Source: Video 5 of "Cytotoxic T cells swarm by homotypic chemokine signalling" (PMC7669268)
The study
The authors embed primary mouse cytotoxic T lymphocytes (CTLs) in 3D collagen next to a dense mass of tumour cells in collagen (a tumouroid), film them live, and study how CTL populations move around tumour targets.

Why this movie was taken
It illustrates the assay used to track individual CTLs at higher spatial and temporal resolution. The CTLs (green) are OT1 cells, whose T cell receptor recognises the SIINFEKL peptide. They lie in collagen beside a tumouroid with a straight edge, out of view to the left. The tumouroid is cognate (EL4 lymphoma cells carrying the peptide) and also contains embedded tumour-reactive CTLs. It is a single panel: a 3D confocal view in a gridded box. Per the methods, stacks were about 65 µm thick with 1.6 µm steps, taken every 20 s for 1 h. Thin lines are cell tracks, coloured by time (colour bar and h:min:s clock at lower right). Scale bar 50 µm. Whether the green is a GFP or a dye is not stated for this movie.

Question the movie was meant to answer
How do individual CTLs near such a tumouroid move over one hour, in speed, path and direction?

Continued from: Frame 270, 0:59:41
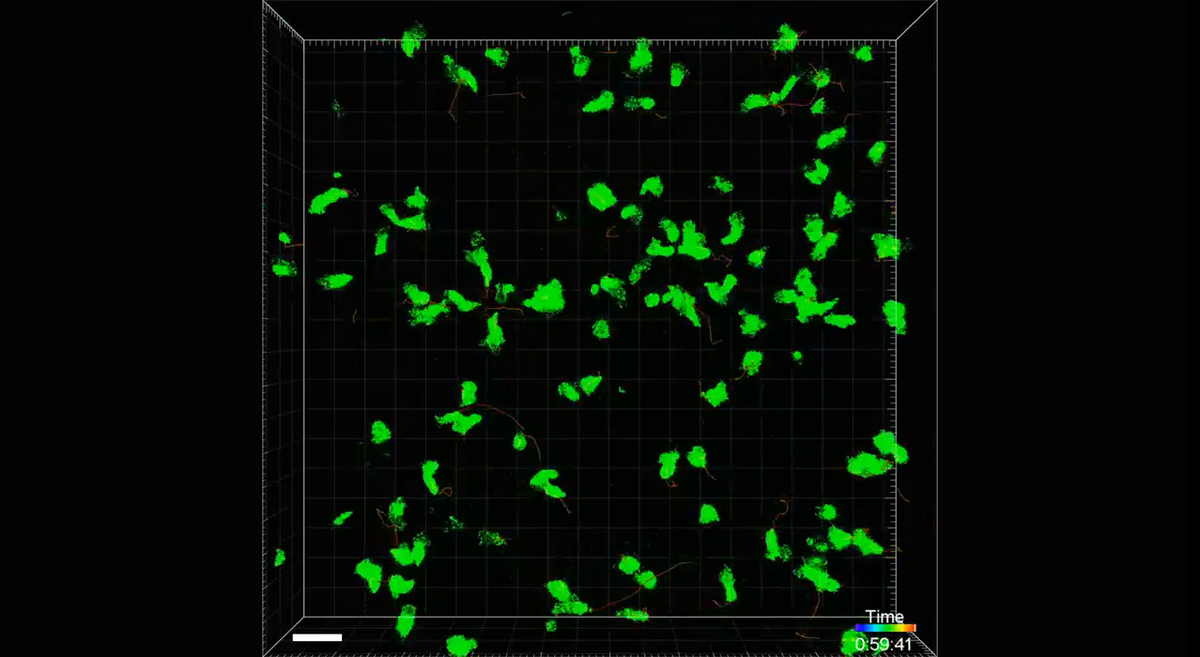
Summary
Killer T cells must touch targets presenting their peptide, so CTLs outside the tumouroid have to crawl through collagen to reach them. In 3D gels this is typically amoeboid: actin pushes the front, myosin contracts the rear, and cells squeeze through existing pores. The CTLs here behave consistently with that, although actin, myosin and collagen are unlabelled.

At 0:00 many CTLs are already elongated. By 7:40 most have relocated, and migration continues to 59:41, gradually slowing. Often a faint, speckled extension leads. By about 14:40, one clump-bound CTL has stretched and released its rear. Polarity resets easily: CTLs reverse near 21:40, 39:20 and 48:00, and one resolves a forked front at 54:41-56:41.

Contacts mostly turn over within minutes: a 90 µm chain present at 25:00 separates by 28:20, and a 150 µm row seen at 56:41 opens by 58:21. Activated CD8 T cells can form LFA-1/ICAM-1-dependent aggregates (PMC6143661), but lasting adhesion is not evident in most of these groups. Some apparent splitting is probably just overlapping cells moving apart in depth. Isolated cells also look about 45% larger in area by the end, for unknown reasons, which makes late masses look bulkier. No target killing can be seen.

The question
The movie answers much of this. Speed: the median one-minute speed of all separable CTLs is about 6.6 µm/min, with a tenth above roughly 16 and about 14% below 2; obvious runs measure 10-20. The median falls from about 7.5 in the first ten minutes to about 5.4 in the last ten, and isolated cells slow too. Tracks break at contacts and movement in depth is missed, so these are estimates. Paths mix fairly straight runs of 45-100 µm with pauses, loops and hairpin turns.

Direction: headings vary from cell to cell, but the population leans toward the tumouroid, by about 1.3 µm/min net (95% interval 0.9-1.65), with no net movement along its edge. Steps faster than 8 µm/min point toward it twice as often as away (771 against 371), and 984 go along it. The lean is strongest at 36:20-50:21 and weak or absent at 13:20-21:40 and 52:21-58:21. A stationary CTL does not shift, so sample drift is not the cause. In a companion movie the same count gave about 2.0 µm/min beside a cognate tumouroid and 0.5 beside a non-cognate one, no more than the drift along that edge. This fits attraction acting on largely wandering cells, but no chemokine is reported here; blocking chemokine receptors would test it.

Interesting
1. CTLs repeatedly gather right of centre and scatter again (about 30:00-45:20, and gathered again at 52:21). That area holds about twice the field's average number of cells, but other places on the same side are as crowded and the fluctuations are no larger than chance would give. I am moderately sure of the recurrence and doubt it needs a special cause. Imaging collagen by reflection alongside the cells would reveal any shared openings.

2. One CTL crawls about 60 µm toward the tumouroid, halts by about 6:40, and stays at that spot for the remaining 53 minutes while neighbours race past. It stopped just below another immobile round cell, which became ragged and faded to specks by 25:00. The arrest is clear; whether it is quiescent, trapped, dying or anchored is unknown. Viability, calcium and actin reporters would help.

3. CTLs reverse and relax their polarity without visible contact: one makes a tight loop alone by 39:20, and one rounds up alone by 59:41. By contrast, two that met near 44:00 stayed joined. Polarity may therefore reset spontaneously. My confidence is low to moderate. An actin reporter and sparse two-colour labelling could compare reversal rates after real contacts with rates in isolated cells.

